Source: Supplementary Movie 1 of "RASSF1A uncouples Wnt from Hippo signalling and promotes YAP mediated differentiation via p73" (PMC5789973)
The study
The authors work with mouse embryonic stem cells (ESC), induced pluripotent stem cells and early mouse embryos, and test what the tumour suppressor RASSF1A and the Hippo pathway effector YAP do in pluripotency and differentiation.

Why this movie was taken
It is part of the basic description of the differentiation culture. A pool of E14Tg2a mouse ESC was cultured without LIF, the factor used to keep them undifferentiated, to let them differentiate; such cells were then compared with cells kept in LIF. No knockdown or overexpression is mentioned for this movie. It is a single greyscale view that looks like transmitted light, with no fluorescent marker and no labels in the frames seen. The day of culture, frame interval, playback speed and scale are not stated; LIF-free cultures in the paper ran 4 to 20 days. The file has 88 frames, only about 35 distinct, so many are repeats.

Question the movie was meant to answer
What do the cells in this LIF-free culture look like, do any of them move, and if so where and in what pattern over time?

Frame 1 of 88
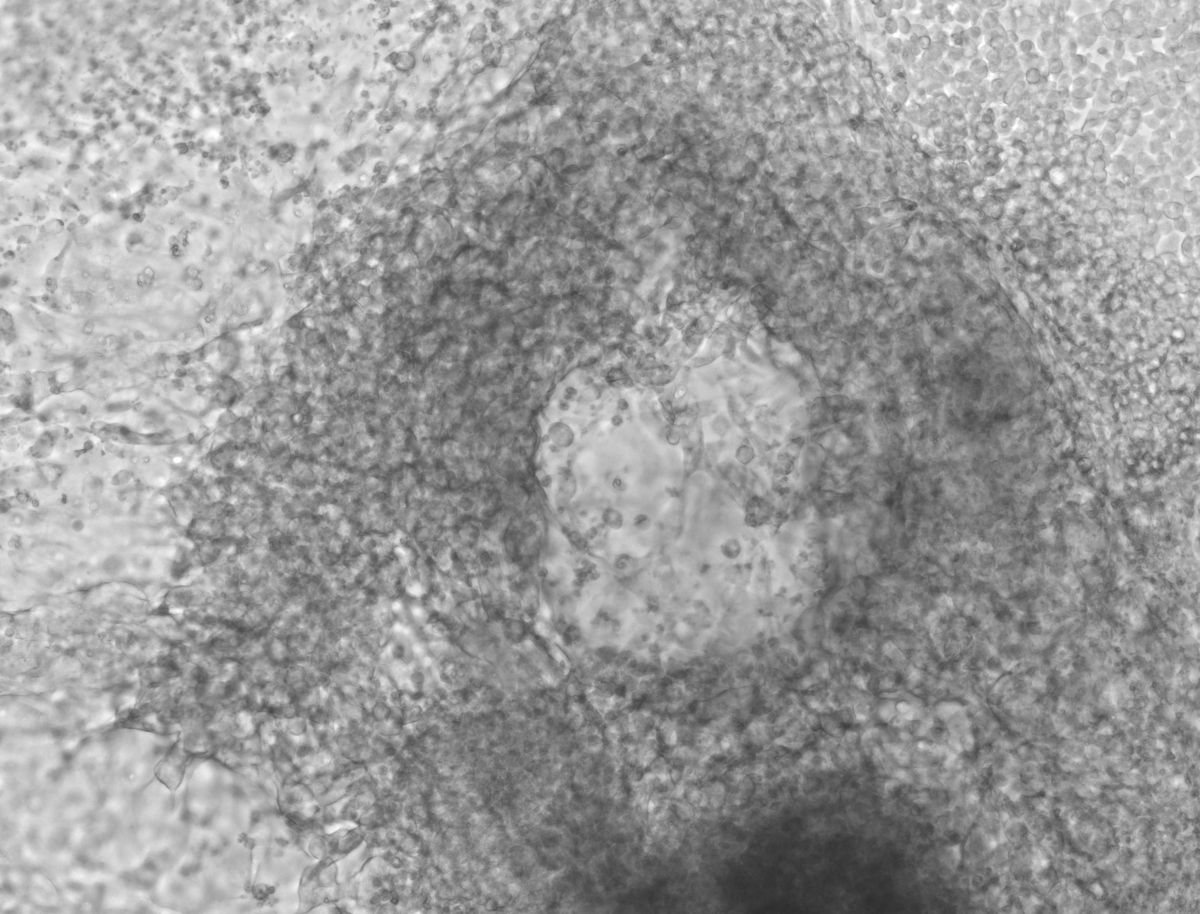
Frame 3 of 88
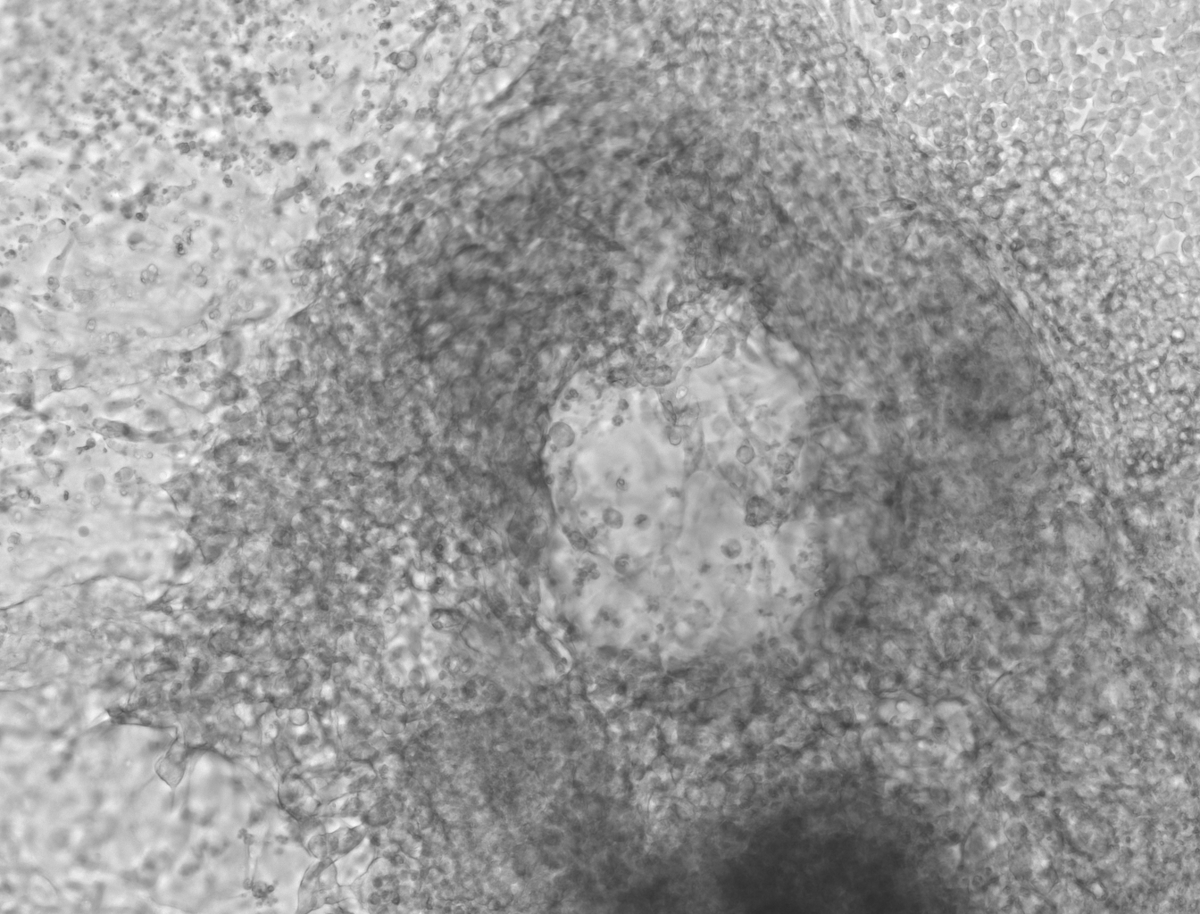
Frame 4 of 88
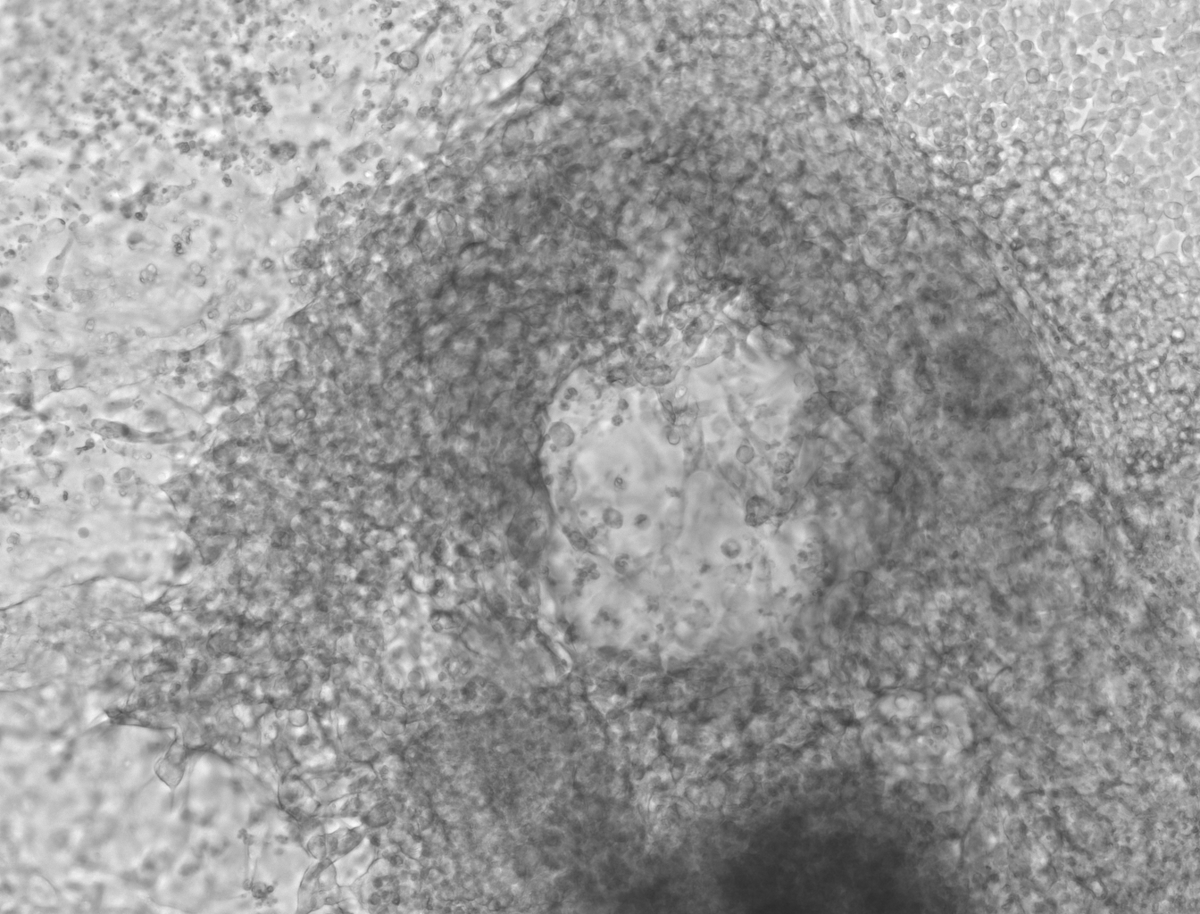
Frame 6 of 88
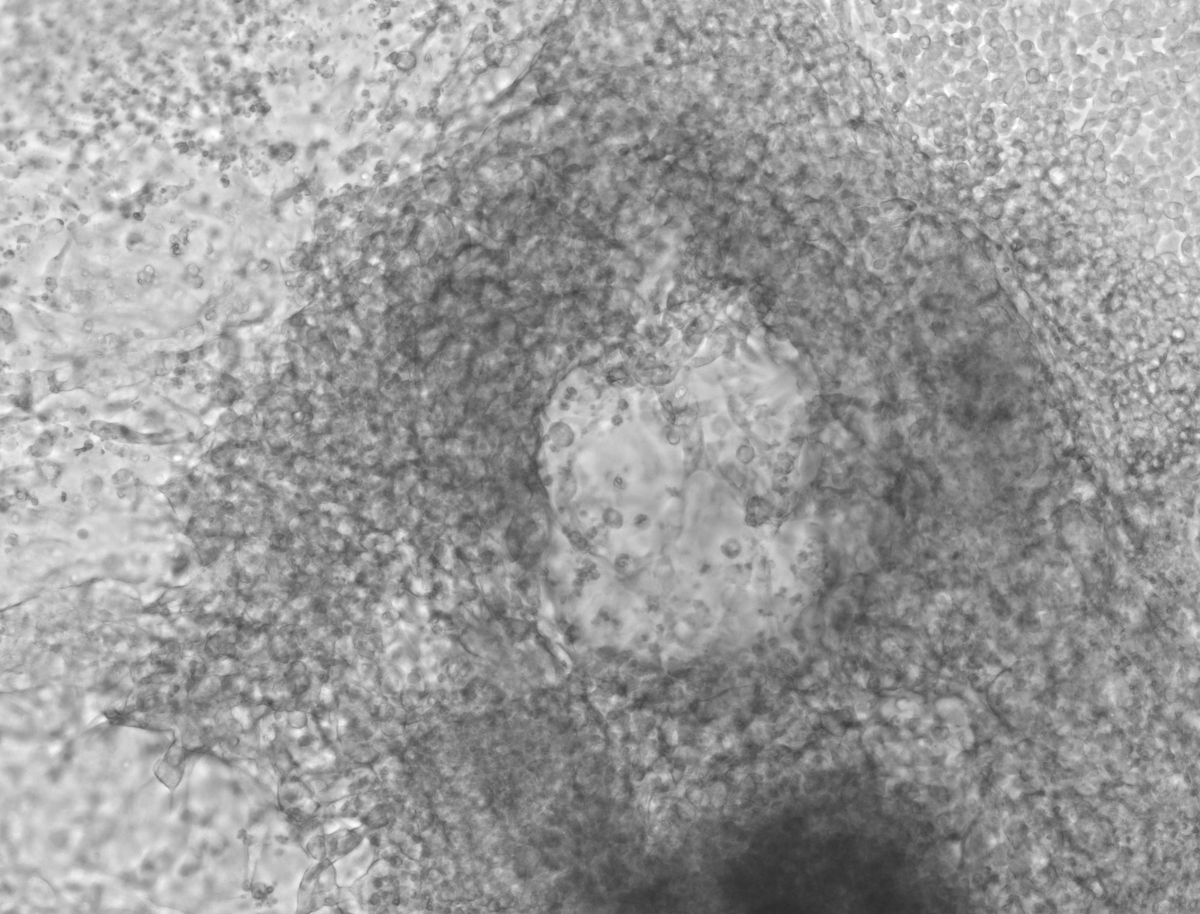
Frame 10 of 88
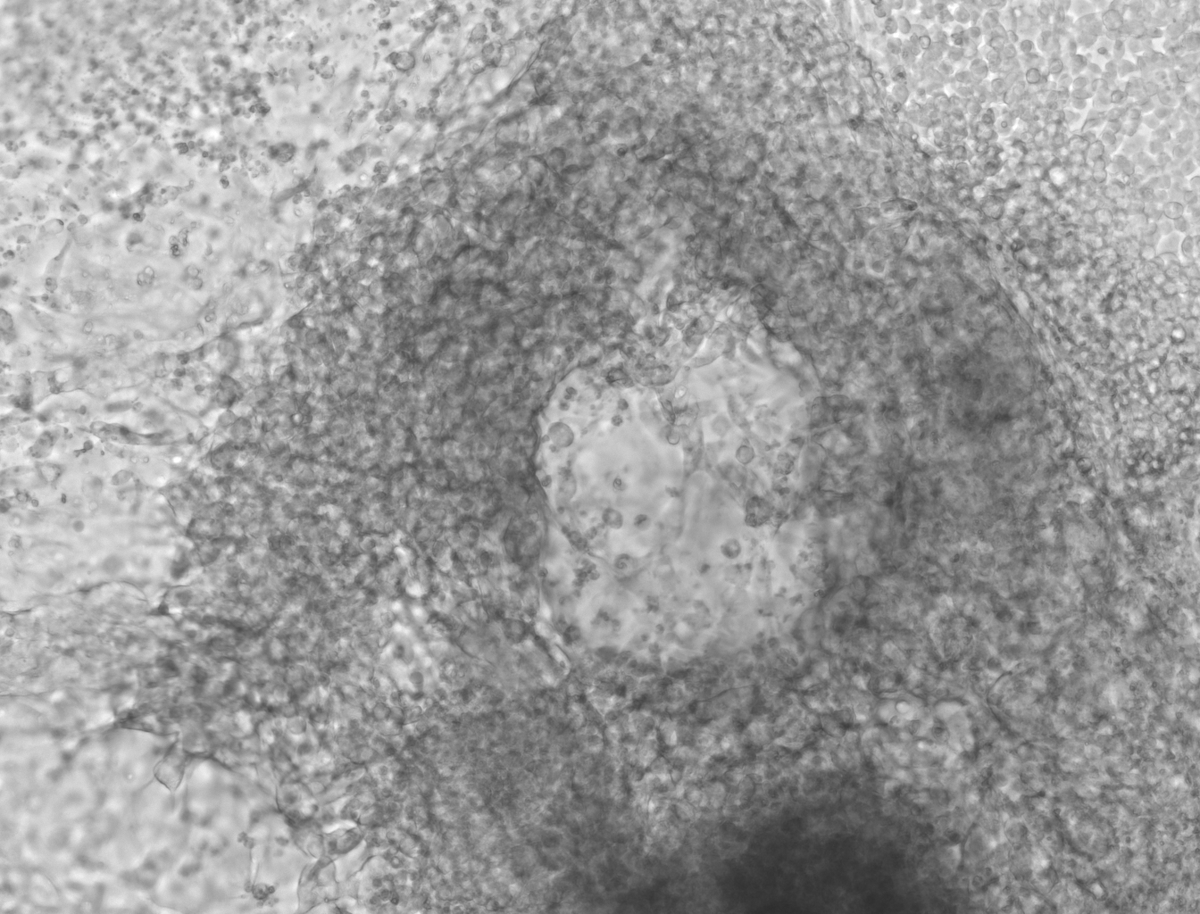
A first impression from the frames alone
The tissue ring beats as an ordered travelling contraction, with the same order each time. Seen: the lower stromal-side flank shortens (10, 19-20, 29-30; frame 1 already shortened), then the upper stromal-side flank and arch converge (3, 12, 21, 31-32), then the flank beside the cobblestone-like field is hauled along the ring (4, 13, 22-23, 32-33) and recoils (5-6, 15-16, 24-26, 34-35). Spans shorten by about 4-5% and recover. Round bodies in the clearing, most stromal-like cells and outer cobblestone-like cells stay fixed, so this is local tissue motion. Established: LIF withdrawal can yield cardiomyocytes that beat and are electrically coupled. Inference: coupled cardiomyocyte-like cells carry the wave. It is notable that differentiation alone, without patterning, gave a multicellular ring with a preferred activation sequence.

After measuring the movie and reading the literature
Beating wave whose far side drifts earlier
A patch of beating tissue grown from mouse stem cells contracts as a wave running from its lower-left edge over the top in all nine filmed beats, but the far right side keeps drifting earlier and in one beat, the last, contracts clearly before the wave reaches the top.

What cannot be tested comes first. This is one unlabelled movie of one culture, so cell identity, electrical coupling and the true starting point are inferred. My one test of coupling to the right flank went against it.

The tissue beats, and the beat travels. Motion tracking of all 88 frames, none identical, shows nine twitches about 9.9 frames apart with rest between them, while clearing debris and the far cobblestone cells hardly move. Each twitch starts as shortening at the lower-left edge, reaches the arch about 2.5 frames later and the upper-right shoulder 0.7 frame after that. With four separated sectors the order holds in 9 of 9 beats, with six adjacent ones in 8 of 9, whatever threshold is used. Sectors shorten 4-5% in area. The inner right strip is stretched as the arch pulls, so 'hauled' is right there, but the outer strip later shortens by itself.

'The same order each time' does not extend to the right flank. The reader saw about four beats, in which the outer right came last. Over all nine, its lag behind the arch falls from 2-2.8 frames to zero (rho -0.88). In frame 81 the lower right has shortened 1.7% before the arch has begun. Patch matching confirms this, but in that beat only: 1 of 9. In beats 1 to 8 it sees no shortening there before the arch begins. Beat 1 also breaks a steady drift, since its lower right is already as early as the shoulder.

Two accounts remain. The right flank may have followed the wave and then escaped, as the flat lag in beats 2-4 hints. Or it may beat on its own: its intervals do not follow those of the arch (correlation -0.17), whereas shoulder and arch do (0.90), and it is slightly faster. I favour the second, weakly; eight intervals cannot settle it. Circulation round the clearing is unlikely because the field rests between beats and circulating waves in rings do not.

The paper reports 'beating cardiac progenitor cells' and prints what looks like this field at 15 days without LIF. Figures 1, 2, 4, 6 and Supplementary Fig. 1 show no wave and no sarcomere marker.

Little here is new. Mouse ESC cardiomyocytes beat and express connexins, contraction order can depart from excitation order, and the activation origin moved in 21 of 30 recordings in the nearest paper. This is an ordinary travelling beat with one region of shifting timing. Longer calcium or voltage recording at a known rate would decide.

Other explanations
1. Followed the wave, then escaped. For: lag flat in beats 2-4 (1.94-2.12), then falling; a hinge near beat 3.75 fits beats 2-9 with residual SD 0.19 against 0.31 for a straight drift. Against: the hinge has a free break point and omits beat 1 (lag 0.94), which fits neither; intervals do not co-vary. 0.25.
2. Right flank beating on its own throughout. For: no interval correlation, shorter mean interval. Against: the flat stretch in beats 2-4. 0.45.
3. Circulation round the clearing. Against: the field rests between beats, the tissue below the clearing shortens at most 0.1%; circulating waves in engineered rings leave no long rest (PMC7070090). A path outside the view is not excluded. 0.05.
4. Pure hauling of a passive right flank. Holds for the inner strip; not for the outer strip.
5. Dropped frame, drift or focus. Beat 7 has a large f61-62 jump and a short delay into the arch, so a dropped frame is possible there; it cannot create right before arch within f81. 0.05.
6. Varying excitation-contraction delay or stretch bias rather than a change in activation. Could contribute to the gradual trend; less able to explain f81. 0.15.

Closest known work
NEAREST, opened in passages: PMC8920264. In 2D stem-cell-derived cardiomyocyte cultures on electrode arrays the pacemaker region moved at least twice in 21 of 30 recordings. Same: activation origin not fixed from beat to beat. Differs: electrical recording and plated monolayers; here contraction in a self-formed mouse patch, where the left start stays and the right flank drifts. What is left as new is only this instance.
PMC7511828 (passages): human iPSC sheets; excitation spreads one way, contraction starts at multiple sites, and a central region may be passively stretched. It also warns that contraction order can differ from excitation order.
PMC4575154 (passages): mouse ESC cardiomyocytes beat spontaneously (43/min), express connexins 40, 43, 45 and synchronise with other cells; passages read show no map of wave order.
PMC7070090 (passages): travelling and re-entrant waves in engineered human iPSC rings, with no long rests during re-entry. Same: ring; differs: here rests.
Search openings only, not opened: PMC7031392, PMC8178324, PMC5119821.

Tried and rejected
Repeated frames (none identical). Drift. Hauling as a full account of the right flank. Circulation round the clearing. My earlier statement that the leading focus slows: dropped, since lower-left intervals show no clear slowing (9.16, 9.96, 10.08, 9.97, 11.01, 9.96, 9.38). My earlier statement that fronts meet from about beat 5: narrowed, since template matching sees right-side shortening ahead of the arch only in beat 9. The bottom-first order in the right patch (rho -0.57 to -0.93 in beats 5-9) is also -0.57 in beat 1, so it is not only a late feature; neighbouring points overlap and their p values are not independent. Dropped frame near 61-62: cannot be excluded. Real speeds: no scale or time base. Searches found no map of wave order in LIF-withdrawn mouse ESC.

